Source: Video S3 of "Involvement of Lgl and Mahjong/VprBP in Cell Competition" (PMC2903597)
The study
The authors study Mahjong (VprBP), a protein that binds the tumour suppressor Lgl, in Drosophila wing discs and in cultured MDCK canine kidney epithelial cells. They ask how cells with altered Mahjong or Lgl behave next to normal cells.

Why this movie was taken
It is the no-tetracycline control. MDCK cells carrying a tetracycline-inducible Mahjong shRNA were labelled with the green dye CMFDA, mixed 1:10 with unlabelled normal MDCK cells and cultured without tetracycline, so knockdown was not induced. Green marks the shRNA-line cells; the normal cells around them carry no dye. According to the methods, EthD-1 was in the medium; it turns red in cells whose plasma membrane is damaged (dead cells). Widefield time-lapse, single panel. The caption gives images every 10 min for 60 h, with fluorescence every 30 min; the file's frame count does not match this exactly, so time per frame is unsure. No clock or scale bar is visible in the first and last frames.

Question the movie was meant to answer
What happens over time to the labelled cells among normal cells when the shRNA is not induced?

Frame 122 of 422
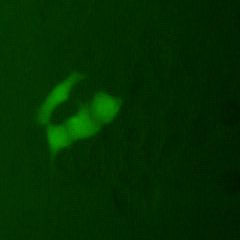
This is a mixed epithelial sheet in which MDCK cells carrying an uninduced Mahjong shRNA are embedded among normal MDCK neighbours. MDCK cells normally form a cohesive monolayer, joined by E-cadherin adherens junctions and tight junctions, and they keep shifting and dividing while they hold contact. Lgl, which Mahjong binds, helps set apical-basal polarity in epithelia. The experiment asks whether altering this pair changes how a cell fares beside normal cells; without tetracycline, Mahjong should stay near normal, so this movie tests whether carrying the construct, the dye or mixed culture alone harms the cells.

The shRNA-line cells have already proliferated: three labelled cells at the start became four when one rounded, brightened and divided near frame 27. Its daughters are now the crescent, stretched as if around a neighbour, and the end cell of a contiguous chain of three, which extends a thin process, probably a protrusion or retraction tail. These two are sisters; how the other two are related is unknown. All four keep CMFDA, which esterases trap inside cells, and their spread shapes suggest they are alive. No EthD-1 signal appears, but this is weak evidence: the study's two knockdown movies show none even over labelled cells that round up and are shed, and those cells also keep CMFDA. The unlabelled space between crescent and chain is probably occupied by normal cells.

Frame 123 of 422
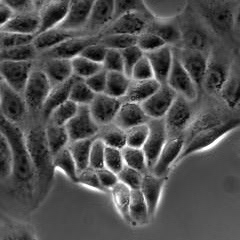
The cells have not visibly changed. Fluorescence has given way to phase contrast, so the missing CMFDA signal is not dye loss or death, and this frame cannot report EthD-1. The normal cells, hidden before, now appear as a crowded epithelial island of small, tightly apposed polygonal cells bordered by flatter, more spread ones.

All four shRNA-line cells can be matched to intact cells within this island. They lie flat with dark cell bodies and continuous borders, and none is rounded or lifted out, which supports the view that they are alive and integrated. At least one unlabelled cell fills the space inside the crescent, confirming that the stretched shRNA-line cell curves around a normal neighbour.

The sheet is not fully confluent: normal cells border a cell-free gap, where some spread thinly while others hold smooth, concave margins, probably under actomyosin tension. The labelled cells sit behind this edge, so they are contacted mostly by other cells.

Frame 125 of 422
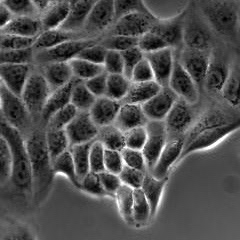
The epithelial island holds together while its free edge relaxes and creeps a little into the cell-free gap. Marginal cells along the concave edge lose much of their bright phase halo and the border advances by a small fraction of a cell diameter beyond the movement of the field, which suggests that the thick, steep border is thinning as they spread. At the protruding tip, one bright, granular cell darkens to match its neighbour and the tip becomes blunter. An edge cell divided here shortly before, near frame 111, so this is probably a daughter respreading onto the substrate. Actin-driven protrusion against the contractile edge would explain this, though no lamellipodium is resolved, and a slight focus change could account for some of the halo loss.

Behind the edge, cells keep the same neighbours and unbroken borders, as expected if their junctions remain intact. Far from it, one elongated cell among the flatter neighbours is shortening and darkening with bright flanks, perhaps starting to round for mitosis. None of the cells matched earlier to the shRNA line divides, rounds or is expelled. This short interval shows no sign of their elimination, but without fluorescence it cannot confirm CMFDA retention.

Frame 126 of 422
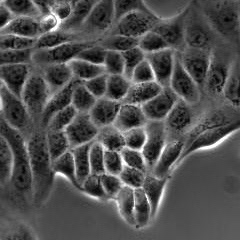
A cell among the flatter, elongated neighbours beyond the compact island probably divides. It had been shortening and darkening over the preceding frames with bright flanks, and now two rounded bodies sit close together in its place, one strongly refractile as it thickens. MDCK cells round for mitosis through actomyosin contraction and hydrostatic pressure, which lets them make room among confining neighbours (PMC4696517), and the paired shape suggests late division. However, no chromosomes or cleavage furrow are resolved, and rounding before death or extrusion remains possible. The site lies outside the island that holds the matched shRNA-line cells and carried no CMFDA in the last fluorescence image, so this is probably a normal cell.

Within the island, cells keep their neighbours and intact borders, and none is expelled. The two tip cells stay joined and advance little. Part of the concave edge has regained a bright halo, yet the border has not moved back, so the small advance into the gap stands. Halo brightness alone is a poor measure of spreading here.

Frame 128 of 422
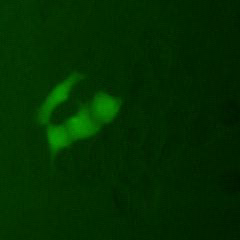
Among the flatter neighbours, the rounded pair has probably completed division. In the last phase view its refractile member darkened and flattened, leaving two compact cells side by side, as daughters do when they lower cortical tension and readhere. That recovery weakens the case for death. A cleavage furrow was never resolved.

The shRNA-line cells keep their places in the epithelium. Matched to phase contrast just before this frame, all four sites hold flat cells with continuous borders, and none has rounded or been extruded, as expected if Mahjong stays near normal without tetracycline. The fluorescence view itself adds nothing new: it is the same image shown at frame 122, so it cannot test CMFDA retention since then. Because that image predates the division, it does show that the dividing cell's site carried no CMFDA beforehand, which supports a normal lineage. Matched to the phase-contrast borders, the unlabelled space between crescent and chain appears to hold two normal cells, not just the one I could confirm earlier.

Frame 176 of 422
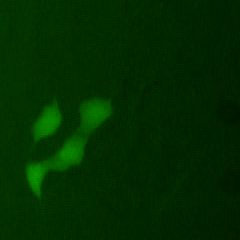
The shRNA-line cells have travelled through the sheet without being eliminated. The process-bearing end cell has moved more than one cell width toward the cell-free gap, the former crescent cell rather less in the same general direction, and the chain's opposite end only about a third of a cell width, so the chain stretches, with tapered cell bodies that still meet at narrow contacts. This looks like collective movement within the epithelium, perhaps combining crawling with traction from neighbours through E-cadherin junctions. The process-bearing cell advanced roughly along its thin process, favouring protrusion over the retraction tail I also offered, and now leads the group near the concave free edge.

The crescent cell has shortened into a lozenge, probably because its neighbours rearranged. Matched to phase contrast, the labelled cells are flat and intact, with unlabelled cells still between the lozenge and chain. None divided to leave extra labelled cells. Each cell holds about as much CMFDA as before, so neither dye loss nor bleaching is evident. Carrying the uninduced construct therefore still causes no visible disadvantage.

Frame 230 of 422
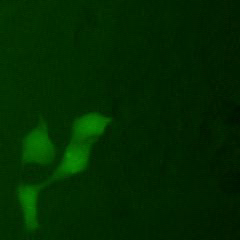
The shRNA-line cells remain spread and motile in a sheet that is still rearranging. All four retain CMFDA, and they advance unequally toward the cell-free gap, so this is cell movement rather than drift of the whole field. The leading cell and the lozenge-shaped cell each move most of a cell width, the two others well under half. The leading cell elongates beside the concave margin, while its link to the middle cell thins to a strand, probably a drawn-out process still carrying adhesion. At the chain's other end the narrow contact has become broad, which argues against simple stretching of the whole chain. The lozenge-shaped cell broadens and trails a thin process, as if crawling with its neighbours.

Meanwhile unlabelled normal cells appear to be dividing repeatedly: in the crowded island, one refractile rounded cell after another gives way to two compact, apposed cells, and a nearby elongated cell becomes two rounded bodies. The earlier pairs darken and flatten back into the sheet, which favours division over death, though no chromosomes are resolved. The labelled cells still number four, so they survive but do not multiply in this interval.

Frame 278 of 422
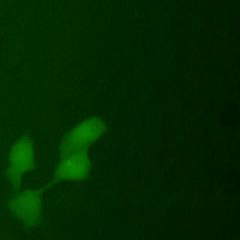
The shRNA-line cells keep rearranging among normal cells, with no sign of elimination. All four retain CMFDA and stay flat, and none has rounded up or left the sheet. The leading cell has stopped advancing and broadened from a narrow column into a wide, flat shape, probably because it has spread into space yielded by its neighbours. The lozenge-shaped cell has narrowed and moved closer to it, now extending a process that nearly touches it, which fits continued crawling.

The leading and middle cells remain joined by a thin strand. Matched to phase contrast, it runs along the border between two unlabelled cells, so normal cells seem to be inserting between former neighbours. Whether it still carries adhesion or is just a remnant process cannot be resolved. The broad contact at the chain's other end persists, and none of the four has divided.

Normal cells add to the crowding. One pressed against the middle labelled cell rounds, blebs and is replaced by small compact cells by about frame 252, probably daughters. At the sheet's far edge another rounds and becomes two refractile, irregular bodies, more likely blebbing late in division than dying, though this is not settled here.

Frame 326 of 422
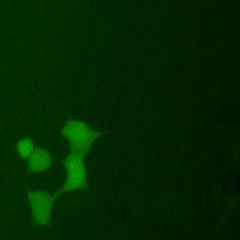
One shRNA-line cell has probably divided, so these cells can proliferate beside normal neighbours during this part of the movie too. Where the single lozenge-shaped cell lay, two apposed CMFDA-bearing cells now sit, bringing the labelled count to five. The cell contracted near frame 311 and by frame 315 was two small, round, bright bodies, as expected when rounding concentrates dye in thicker bodies. One of them blebbed for a few frames, as cells often do late in cytokinesis, then smoothed. One has since broadened and dimmed, probably by spreading back onto the substrate. The other stays compact with a bright phase halo, so it is probably respreading later. Together they hold about as much CMFDA as the parent did, as expected if division shared out its cytoplasm; this and the return to smooth outlines argue against fragmentation after death, though no furrow was seen.

The strand between the leading and middle cells has shortened and thickened as these cells drew closer, so normal cells have not severed this link, and it may still carry adhesion. Nearby, an unlabelled rounded cell turns irregular and bubbly, which could be mitotic blebbing or early apoptosis.

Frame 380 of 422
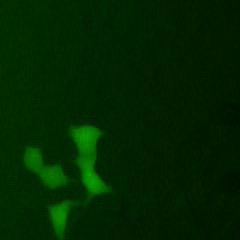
Both products of the probable division have settled into the epithelium as spread cells, which strengthens the case that the shRNA-line cell completed division and left viable daughters. The smaller, rounder one has broadened and dimmed to match its sister while its total CMFDA stays the same, as expected when dye in a thick body spreads out. Both now line up with flat, dark polygonal cells whose borders are continuous with their unlabelled neighbours, so they have probably re-formed lateral contacts. They still touch each other.

The five labelled cells retain CMFDA and have moved by unequal amounts through the sheet: the leading cell, the middle cell and one daughter by over half a cell width, the other two much less. The leading cell has tapered into a wedge, and its link to the middle cell has thinned to a faint but still continuous thread, so the earlier shortening was temporary. Traction and intercalating normal cells could be drawing it out. The broad contact elsewhere in the chain persists, narrowed as both cells elongate.

Normal cells meanwhile close most of the remaining cell-free gap, and one at its margin divides beside the leading cell. Uninduced cells therefore continue to survive, with no extrusion of a followed cell seen.

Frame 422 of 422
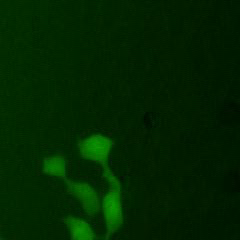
The followed shRNA-line cells reach the end of the movie spread and still moving among normal neighbours. All five retain CMFDA, though the leading cell is now partly out of view. The broad contact between the chain's middle and far-end cells has stretched into a thin, kinked process: the far-end cell rounds into a broad polygon while the middle cell moves on. In phase contrast this process runs between unlabelled cells, so intercalation and unequal crawling are probably drawing former neighbours apart. The two probable daughters are separating the same way, linked only by a tapered tip.

The sheet now fills the view, with no cell-free gap visible. Two unlabelled cells become bright, compact bodies, suggesting apoptosis: a small dark one against the middle labelled cell, abruptly at about frame 393 and for good, and a coarsely granular one at frame 418. Another rounds and gives two apposed bodies, probably by division. As the gap closes, a small, very bright CMFDA-bearing refractile body also appears at the margin of the view around frames 398 to 404 and is gone by 410. It could be a rounded or shed shRNA-line cell, or a fragment, from outside the field. None of the five followed cells is lost, but loss of labelled cells elsewhere cannot be excluded.

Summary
MDCK cells formed a cohesive epithelium that kept crawling, dividing and exchanging neighbours while its borders stayed continuous. If the phase images are 10 min apart and the fluorescence images are inserted between them, the file covers about 58 h and frames 122–422 about 42 h; each fluorescence image is shown twice, so new ones come only every 12 frames. Three uninduced shRNA-line cells at the start became four when one divided near frame 27; its daughters became the crescent and the leading end of a chain of three (frame 122). By frames 176–230 the cells moved unequally toward a cell-free gap, and the chain stretched as normal cells came between its members. The crescent shortened and probably divided near frame 315; the two products together kept the parent's CMFDA and had spread by frame 380. The gap shrank throughout and was gone from view at the end. All five followed cells kept CMFDA at frame 422. Actin-driven crawling and cadherin-transmitted traction probably drove the rearrangement, but neither was imaged.

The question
Without induction, the labelled cells survive among normal cells. They stay spread within the sheet, move, change neighbours and divide: three cells became four by frame 37 and five by frame 314, all still present at 422, one partly out of view. None of the followed cells was extruded. In the two knockdown movies, by contrast, labelled cells round into lasting, refractile, very bright bodies. This argues that the construct, dye or mixing alone does not eliminate the cells. Survival is judged from shape, movement and division: no EthD-1 signal appears here, but none appears over the shed cells of the knockdown movies either, and those keep CMFDA. The answer is partial for the population: one small group in one field, and a compact CMFDA-bright body of unknown origin passed at the margin around frames 398–404. Mahjong level was not measured.

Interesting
1. Former neighbours remain linked by thin processes while normal cells come between them (frames 278, 326, 380, 422). These could be drawn-out adhesions, retraction fibres or basal protrusions. The processes are clear; their nature is not. Confocal imaging of E-cadherin and membrane, with laser cutting to test tension, would distinguish these.

2. The labelled group first advances toward the gap, then between frames 326 and 422 all five shift sideways. Their part of the sheet turns with them, while the other quadrants move much less, so this is regional flow rather than stage drift; the epithelium may have redirected its flow as the gap closed. I am moderately sure. Velocity mapping of all cells, with and without a gap, would test this.

3. Both labelled divisions fall in one lineage: a cell divided near frame 27, and one of its daughters again near frame 315, roughly 40 h later on the same timing. The two other founders never divided, although many normal cells did. Crowding, dye toxicity, leaky knockdown or chance could explain this; confidence is low. Tracking many dyed parental, dyed uninduced and undyed cells with a nuclear marker, alongside Mahjong immunoblots, would separate these.

